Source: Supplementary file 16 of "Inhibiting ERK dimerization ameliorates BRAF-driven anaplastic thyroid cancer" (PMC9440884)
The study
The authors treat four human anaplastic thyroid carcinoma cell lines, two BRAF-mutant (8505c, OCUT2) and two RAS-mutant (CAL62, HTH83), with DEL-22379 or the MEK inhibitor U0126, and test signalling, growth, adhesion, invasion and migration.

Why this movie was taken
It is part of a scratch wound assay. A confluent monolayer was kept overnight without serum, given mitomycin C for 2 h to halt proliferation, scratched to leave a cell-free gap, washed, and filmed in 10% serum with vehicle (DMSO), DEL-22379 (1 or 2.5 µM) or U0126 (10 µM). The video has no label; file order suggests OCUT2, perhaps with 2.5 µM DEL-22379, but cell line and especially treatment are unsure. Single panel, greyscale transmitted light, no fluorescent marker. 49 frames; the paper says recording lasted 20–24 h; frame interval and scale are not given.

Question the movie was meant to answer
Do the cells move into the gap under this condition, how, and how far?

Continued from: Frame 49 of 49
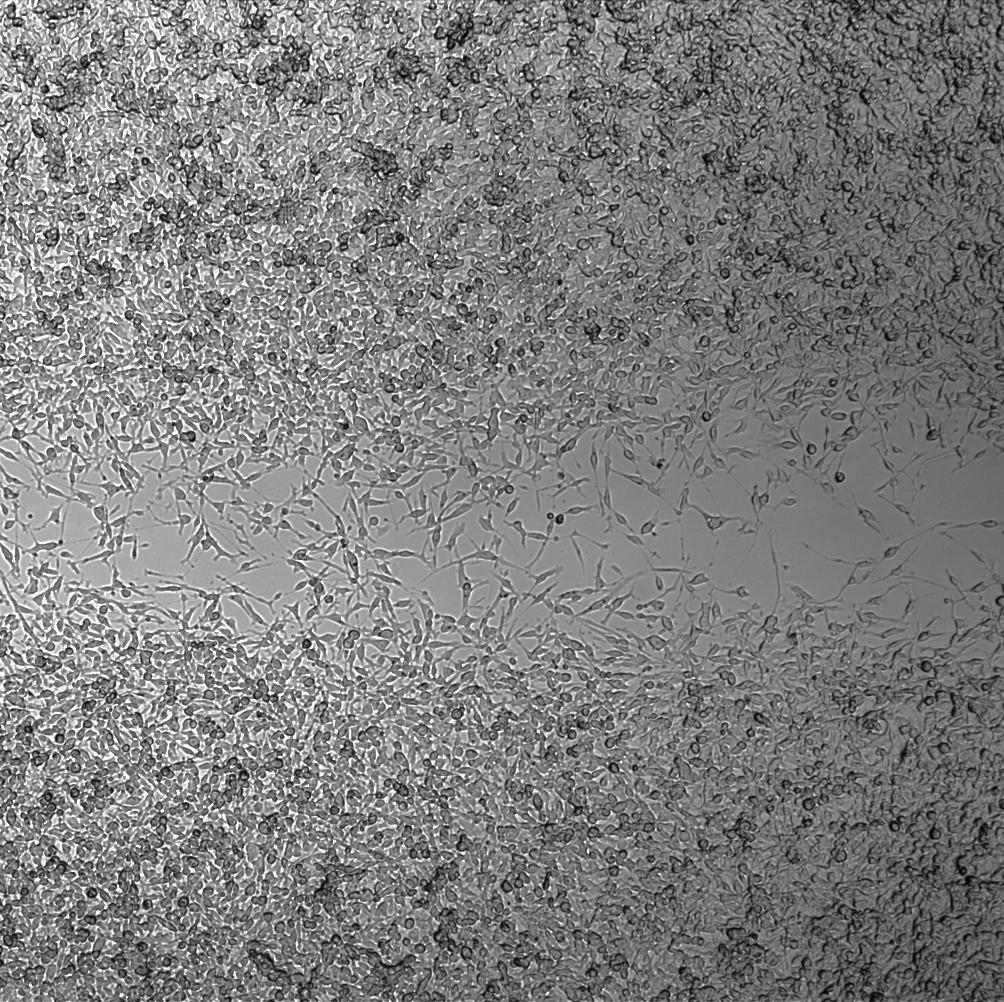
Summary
These carcinoma cells fill the wound mainly as weakly coupled single crawlers, not as a cohesive sheet. Free space on one side and returned serum probably let edge cells build Rac-driven actin fronts, while myosin releases their rears. If the recording lasted 20–24 h, one frame is about 25–30 min. Compact edge cells start moving by frame 5 (about 2 h), become spindles by frame 8, and send scouts from both banks by frame 11 (4–5 h). Polarisation reaches followers by frame 19 (8–9 h), and the packed margins are about half their original distance apart by frame 28 (11–13 h). The fronts first meet around frame 20 (8–10 h), but early links break; a lasting bridge forms only from frames 30–32 (12–15 h). After that the margins still advance, but at less than half their earlier speed, and arriving cells thicken an open mesh to frame 49 without sealing the wound. Contact inhibition and weak adhesion probably keep the mesh open. Many round cells appear to divide, some abnormally, and a few probably die.

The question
The cells do move into the gap. They crawl individually from both banks as changeable spindles and branched cells (frames 8–19), then meet as a loose network (frames 30–49). Frames 1, 15, 28 and 49 show the distance: the packed margins end at roughly a third of their original separation, and about an eighth of the original wound is still bare, rising to about a fifth at the emptier end.

The movie answers the question clearly for whether and how cells move, but only partly for how far, because there is no scale and the margin becomes diffuse. It cannot show a drug effect, because treatment and cell line are uncertain. Three neighbouring recordings in the file series (files 14, 15 and 17) also close to roughly a third or further, so this movie shows no obvious block; they too are unlabelled single wounds.

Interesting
Division, normal and abnormal, after mitomycin C. Round cells give way to touching pairs (frames 24–26, 30, 34, 35, 39, 40), and several pairs spread as two cells. One large round cell breaks into about five bodies (frame 31), and another stays round for three to four hours before collapsing (frames 23–31). Most of these come too late for cells that were already in G2 at treatment, so some probably replicated damaged DNA and entered mitosis late. Proliferation may therefore add to closure. Fairly sure of division, unsure of its cause; test with H2B-fluorescent nuclei, EdU and phospho-histone H3, with and without mitomycin C and drug.

Contact without sealing. Bank-to-bank links form and fail (frames 20–28), and the later bridge stays an open mesh. Contact inhibition with few stable junctions could explain this; in neural crest cells, E-cadherin suppresses such repulsion (PMC4552721). Sure of the pattern, unsure of the cause; test by tracking collisions at higher magnification, staining cadherins, and restoring E-cadherin or altering Eph signalling.

Protrusion uncoupled from body movement. One cell holds a long process into the gap while its body stays at the margin (frames 38–49), and a scout trails a hair-thin tail until release (frames 26–29). Traction or rear release may be limiting, perhaps through ERK-dependent adhesion turnover. Low confidence, with few cells; test with paxillin imaging and traction microscopy, with and without ROCK or ERK-pathway inhibition.

